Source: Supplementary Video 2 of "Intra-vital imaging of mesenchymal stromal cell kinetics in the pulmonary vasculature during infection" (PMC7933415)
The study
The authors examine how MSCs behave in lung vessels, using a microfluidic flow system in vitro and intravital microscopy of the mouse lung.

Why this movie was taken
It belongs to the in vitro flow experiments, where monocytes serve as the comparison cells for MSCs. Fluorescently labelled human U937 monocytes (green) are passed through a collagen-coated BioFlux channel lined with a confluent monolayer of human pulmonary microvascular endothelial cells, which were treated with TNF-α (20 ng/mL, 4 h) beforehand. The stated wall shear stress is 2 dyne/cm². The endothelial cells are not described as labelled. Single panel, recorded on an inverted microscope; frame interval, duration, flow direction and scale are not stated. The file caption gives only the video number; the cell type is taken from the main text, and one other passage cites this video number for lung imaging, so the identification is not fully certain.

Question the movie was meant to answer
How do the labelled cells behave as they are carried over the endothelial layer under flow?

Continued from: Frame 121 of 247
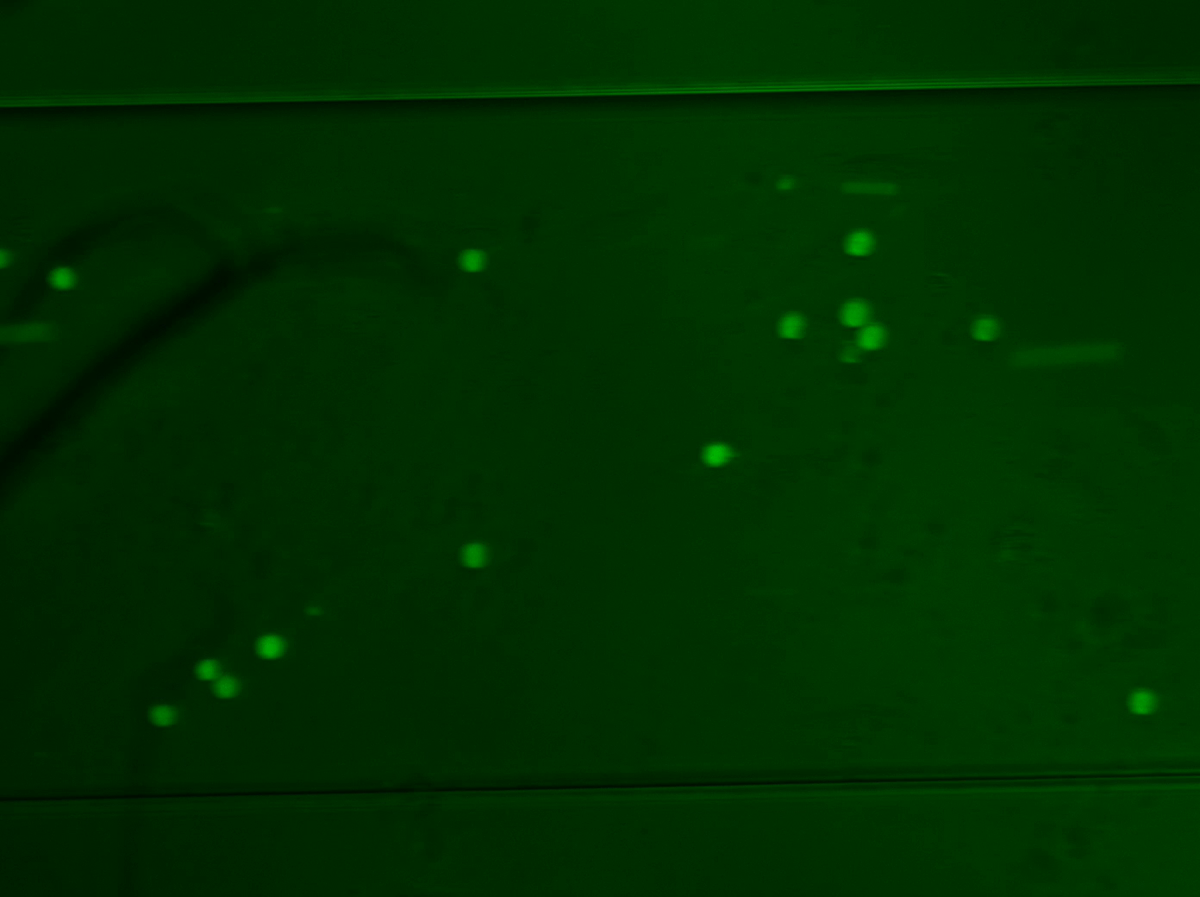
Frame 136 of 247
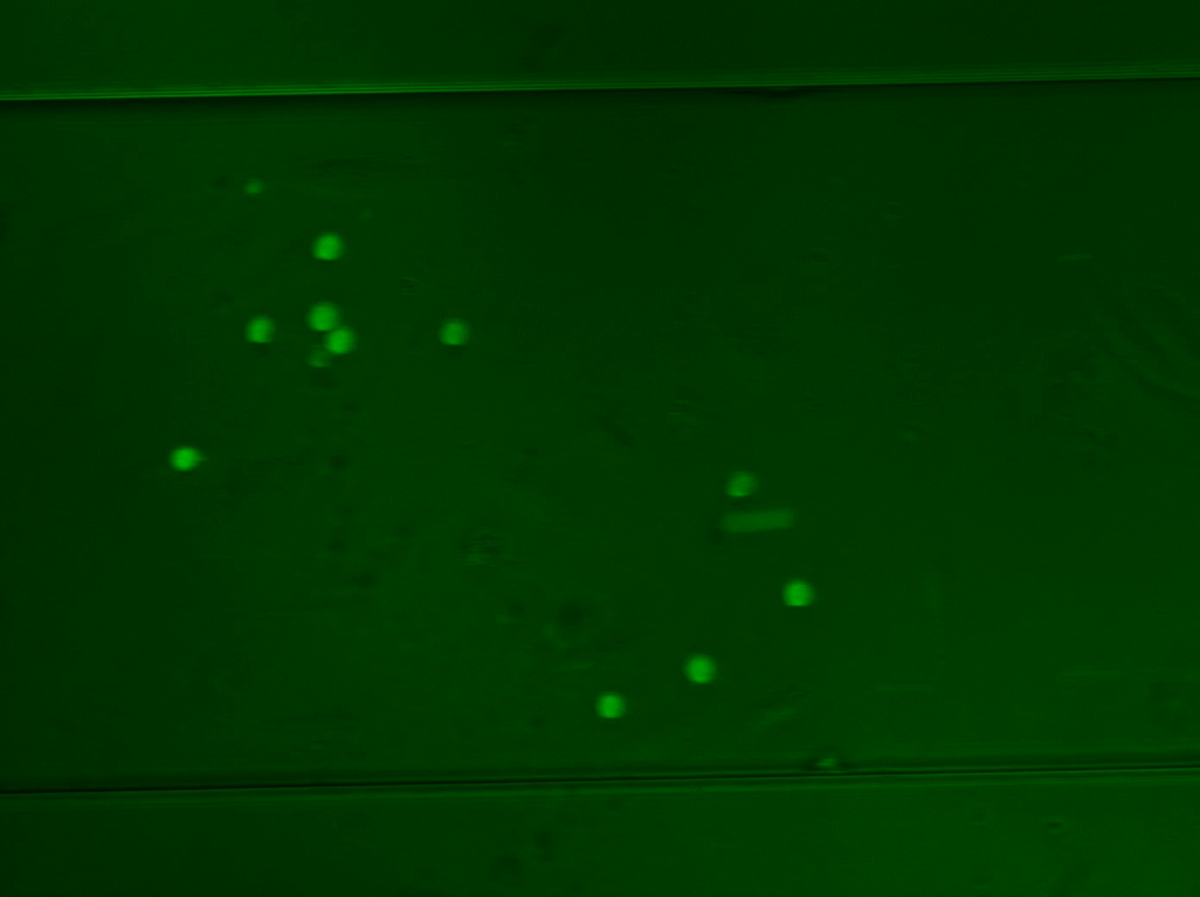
Arrested monocytes remain fixed even when free cells cross directly over them in the plane of the image. All seven followed from frame 121 to 136 keep their spacing to within a few hundredths of a cell diameter, leaving no room for measurable rolling.

One free monocyte, moving at about seven diameters per frame relative to the endothelium, crosses the touching pair by frame 126. A fainter one, at almost nine, crosses the cell with the short tip by frame 129. Their lines of travel lie within about a third of a diameter of the bound cells, yet neither free cell stops nor displaces one. That suggests clearance in height, so it says little about whether true contact would cause capture.

Downstream, three more bound monocytes, including a dimmer one, join the last single in a loose arc. Gaps of three to four diameters argue against direct cell-to-cell contact holding them, so local endothelial adhesiveness or chance is likelier. Another free cell, also averaging about seven diameters per frame, passes the dimmer one without joining.

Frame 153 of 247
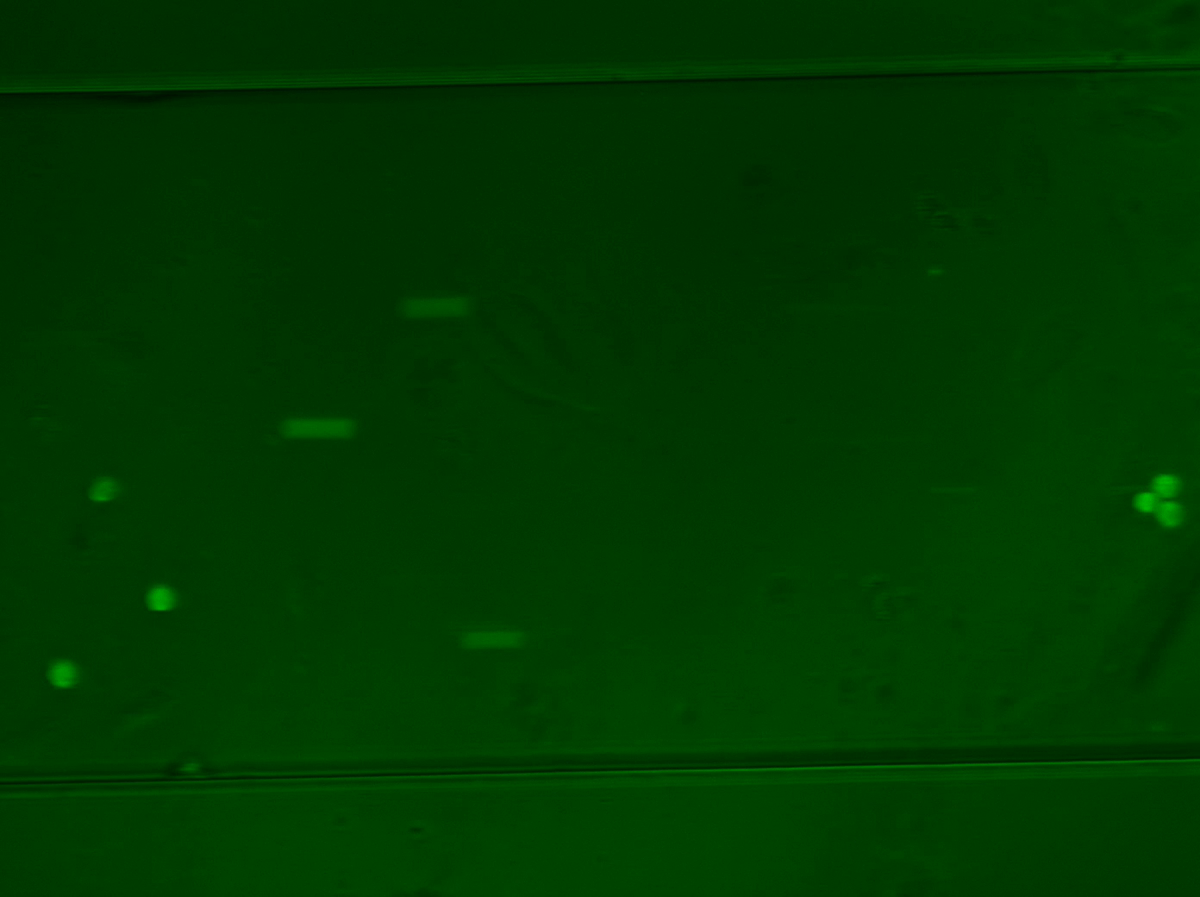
Firm arrest still holds, and free monocytes keep passing bound cells without being caught. Through frame 145, two free cells in succession, at roughly 7 to 8 cell diameters per frame relative to the endothelium, cross within about half a diameter of the same bound cell in the arc. It stays put, as do its neighbours, whose spacing is unchanged to the end of the interval. A slower monocyte, at about 5.4 diameters per frame, then threads between two bound cells, about a diameter from each. It probably travels lower in the flow, yet it neither pauses nor joins them, so proximity alone is not enough for capture.

Downstream, about thirty-five diameters of endothelium carry no bound monocyte, only a fixed speck, before a tight trio appears. The trio's sharp, round cells suggest arrest, but one frame cannot confirm it. Such an isolated clump could reflect arrival as an aggregate, an adhesive patch or earlier cell-assisted capture; none was seen happening.

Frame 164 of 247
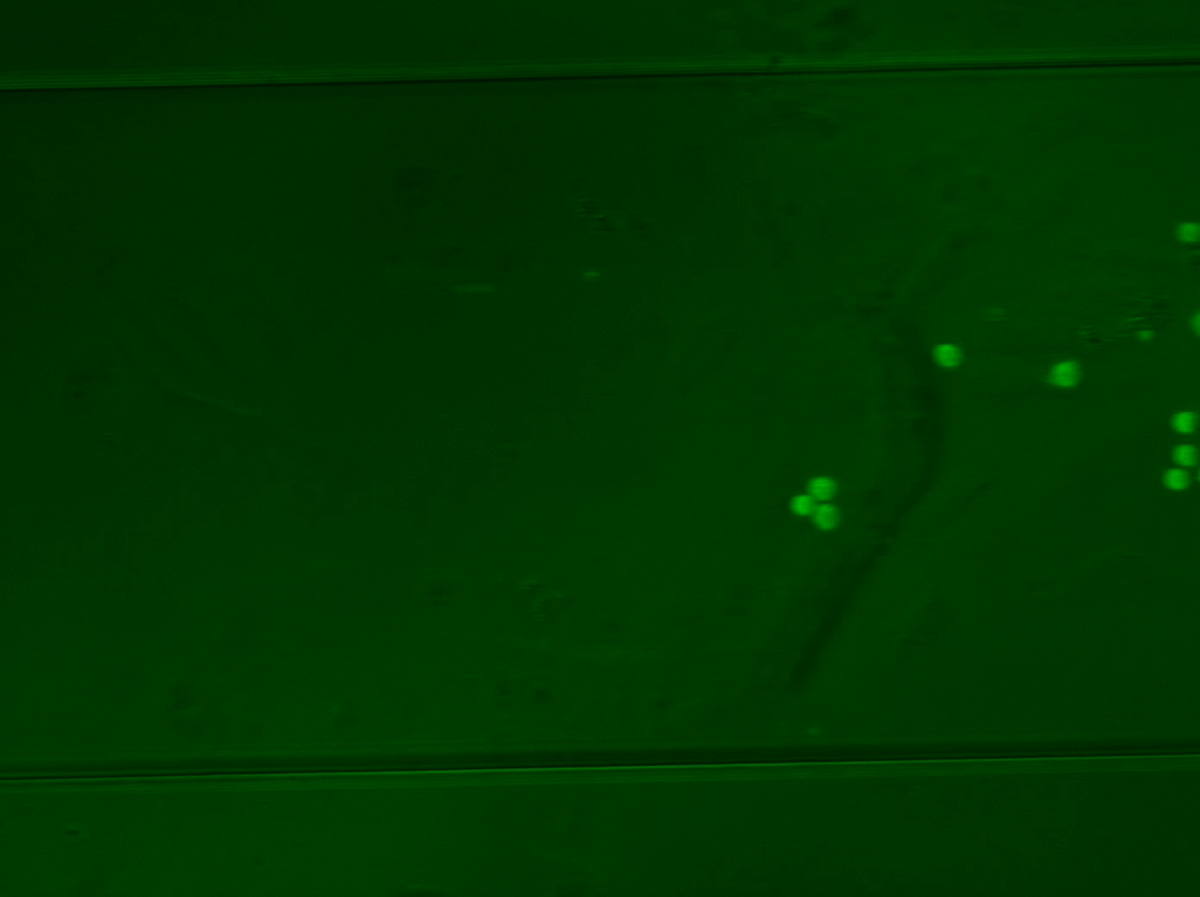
The trio is firmly arrested: its cells keep their spacing from one another and from the fixed upstream speck as the survey moves past, so clustered cells hold against shear as singles do. The three free monocytes present at frame 153 keep moving at roughly 6 to 7.5 cell diameters per frame relative to the endothelium until they leave view after frame 157. One passes about 2.5 diameters beside the trio without slowing, probably out of reach of its members and above the adhesive surface. A thin, fainter body follows at about 4.5, perhaps a fragment carried nearer the wall.

Downstream, capture becomes denser again. Two singles hold station relative to the trio, and at least five more round monocytes are just entering, too recently to confirm arrest. A dark, bent band crosses the channel between trio and singles, perhaps a fold or gap in the cell layer or its collagen coat. It could alter local flow or adhesiveness, but cells lie on both sides, so its role is a guess.

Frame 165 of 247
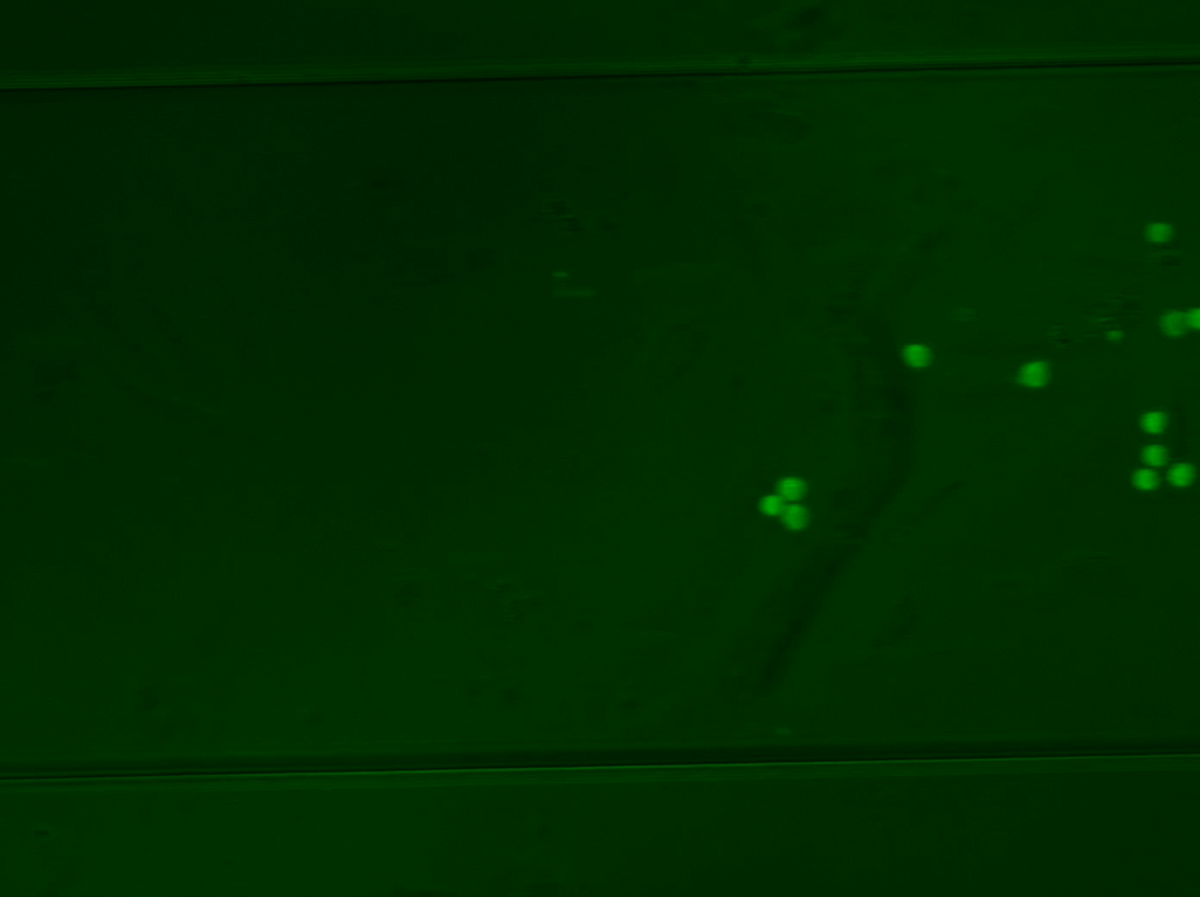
The newly reached monocytes are arrested too, at least over this single step. The four that were clear of the view's edge at frame 164 now shift by the same distance as the trio, the two singles and the dark band, with no measurable slip. This supports firm adhesion, though one interval is too short to exclude very slow rolling.

Capture does become denser here. Three monocytes in a row across the channel gain a fourth close neighbour just downstream, and a touching pair, one member dimmer, lies to one side. These cells are being revealed by the survey rather than freshly caught. A row across the flow again fits a local adhesive patch at least as well as cell-assisted capture.

The second single tapers slightly upstream in both frames. That is where a load-bearing tether would lie, but a surface bump or debris could look the same. The thin body still travels at about 4.5 diameters per frame, passing the fixed speck without stopping.

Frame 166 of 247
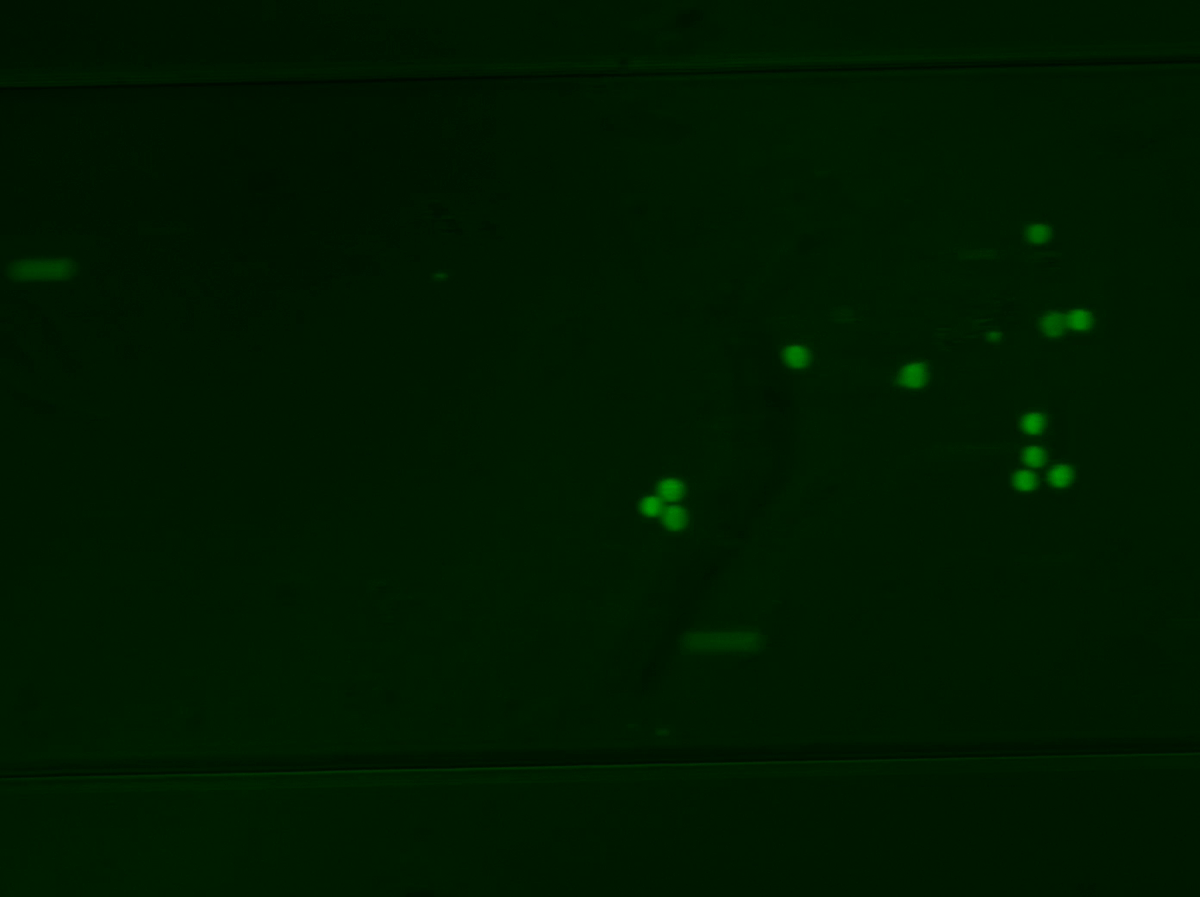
The bound monocytes pass a longer test of adhesion: the trio, both singles, the four-cell group and the others all shift together by about four and a half cell diameters, with no measurable slip. That is several times the recent average step of the survey, so more time has probably passed than one frame suggests, making slow rolling less likely here. The touching pair, now fully in view, keeps its spacing too.

Two free monocytes reappear as streaks about two and a half to three diameters long. One is far down the channel near a side wall, though absent a frame ago, as expected if flow carried it in during the skipped time. The other enters upstream. Neither shows capture. The thin body is no longer identifiable, but the gap and dimmer image prevent reading this as arrest or loss.

The second single keeps its upstream taper, so it is a lasting feature; a tether remains only one possibility. No bound monocytes appear in the short stretch just revealed downstream.

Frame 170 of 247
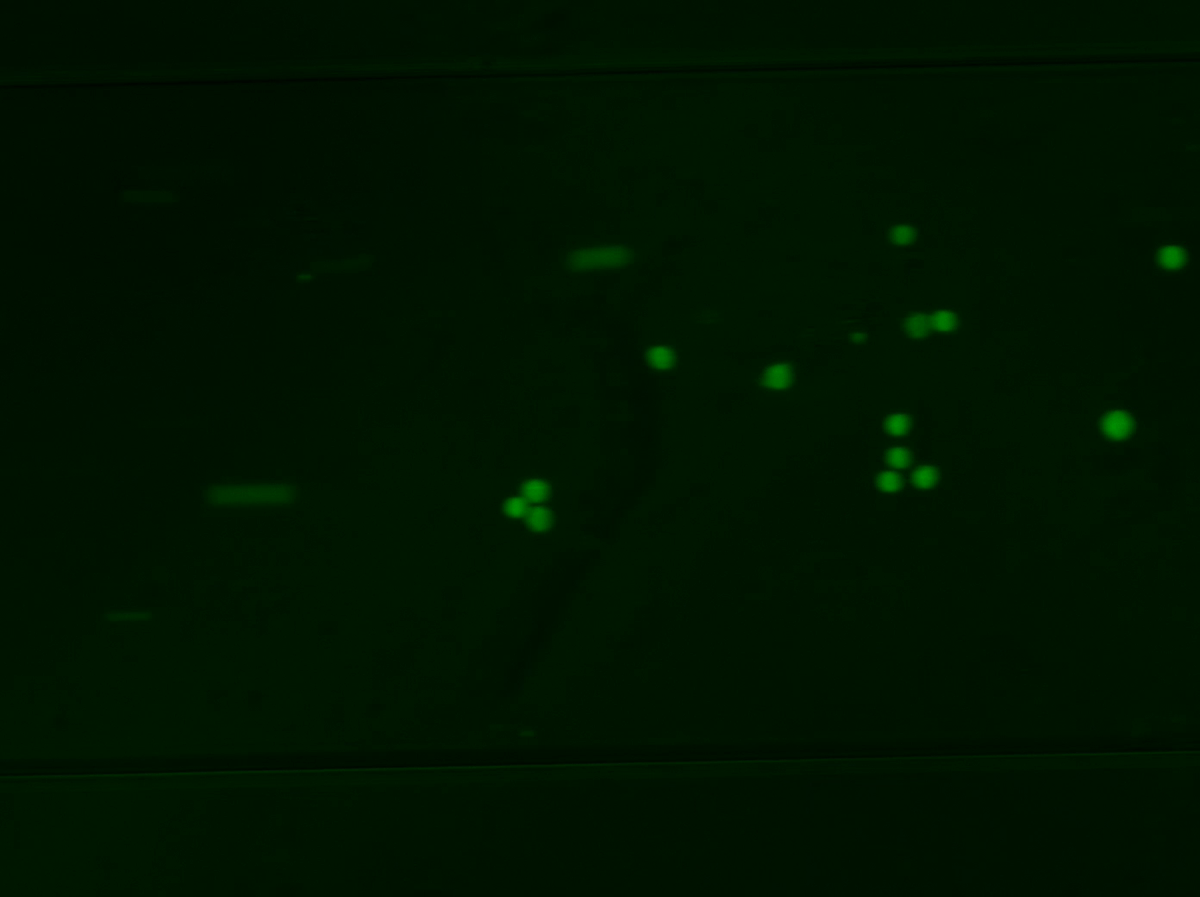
The bound monocytes keep resisting drag: the trio, both singles, the four-cell group and the pair shift together with the dark band and specks by about five cell diameters, without measurable slip.

Around them, flow layering persists. Relative to the endothelium, the free monocyte that entered upstream at frame 166 travels at about 6 diameters per frame, and the longer streak near the side wall at about 8.5 before leaving view after frame 168. Neither pauses, even where the faster one passes beyond the dark band. The slower one swings sideways by roughly half a diameter after passing a fixed speck, perhaps because uneven surface relief bends the streamlines there; tethering would instead have slowed it. Another fast cell is heading almost straight toward the trio but has not reached it.

Downstream, two more round monocytes come into view. One is about a fifth wider than its neighbours and already moves with the bound cells. Natural size variation or early flattening could explain its width. The other appeared too recently to confirm arrest.

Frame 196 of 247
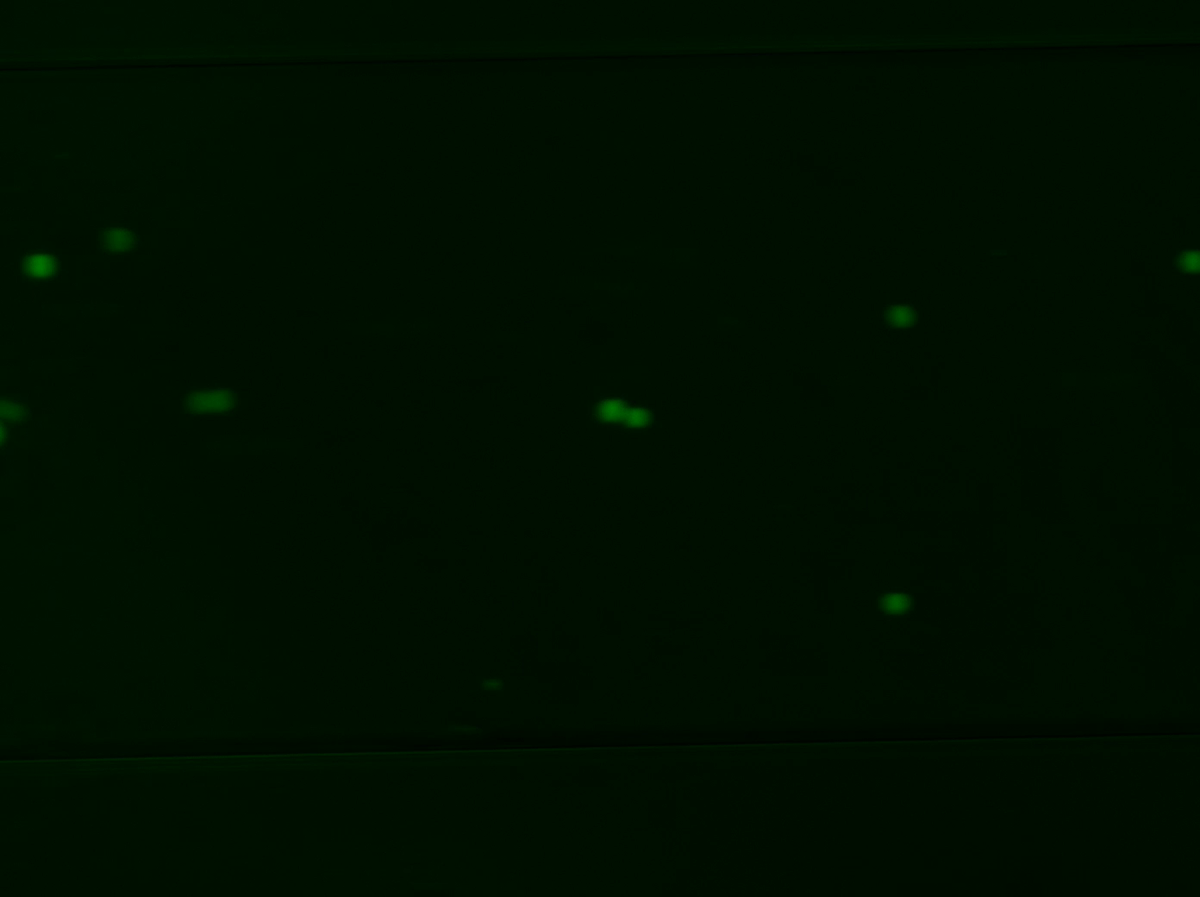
The arrested monocytes still hold, and near misses again end in passage. The fast cell that was heading toward the trio at frame 170 probably reappears by frame 174, having averaged about 8 cell diameters per frame relative to the endothelium. Its line of travel overlaps both the trio and the four-cell group, yet both keep their shape and spacing, so it probably flew above them.

At frame 187 a slower free monocyte skirts the single beside the wide cell, about one diameter away. Its streak bows around that cell, so it may be low enough to feel the disturbed flow. What is probably this cell then averages about 6 diameters per frame, showing no lasting capture.

That single is now confirmed as arrested, and so is a dimmer cell near it. The wide cell does not visibly enlarge, giving no support to ongoing flattening. About eighteen diameters of bare endothelium follow, then a touching pair and two singles, which also move together without slip.

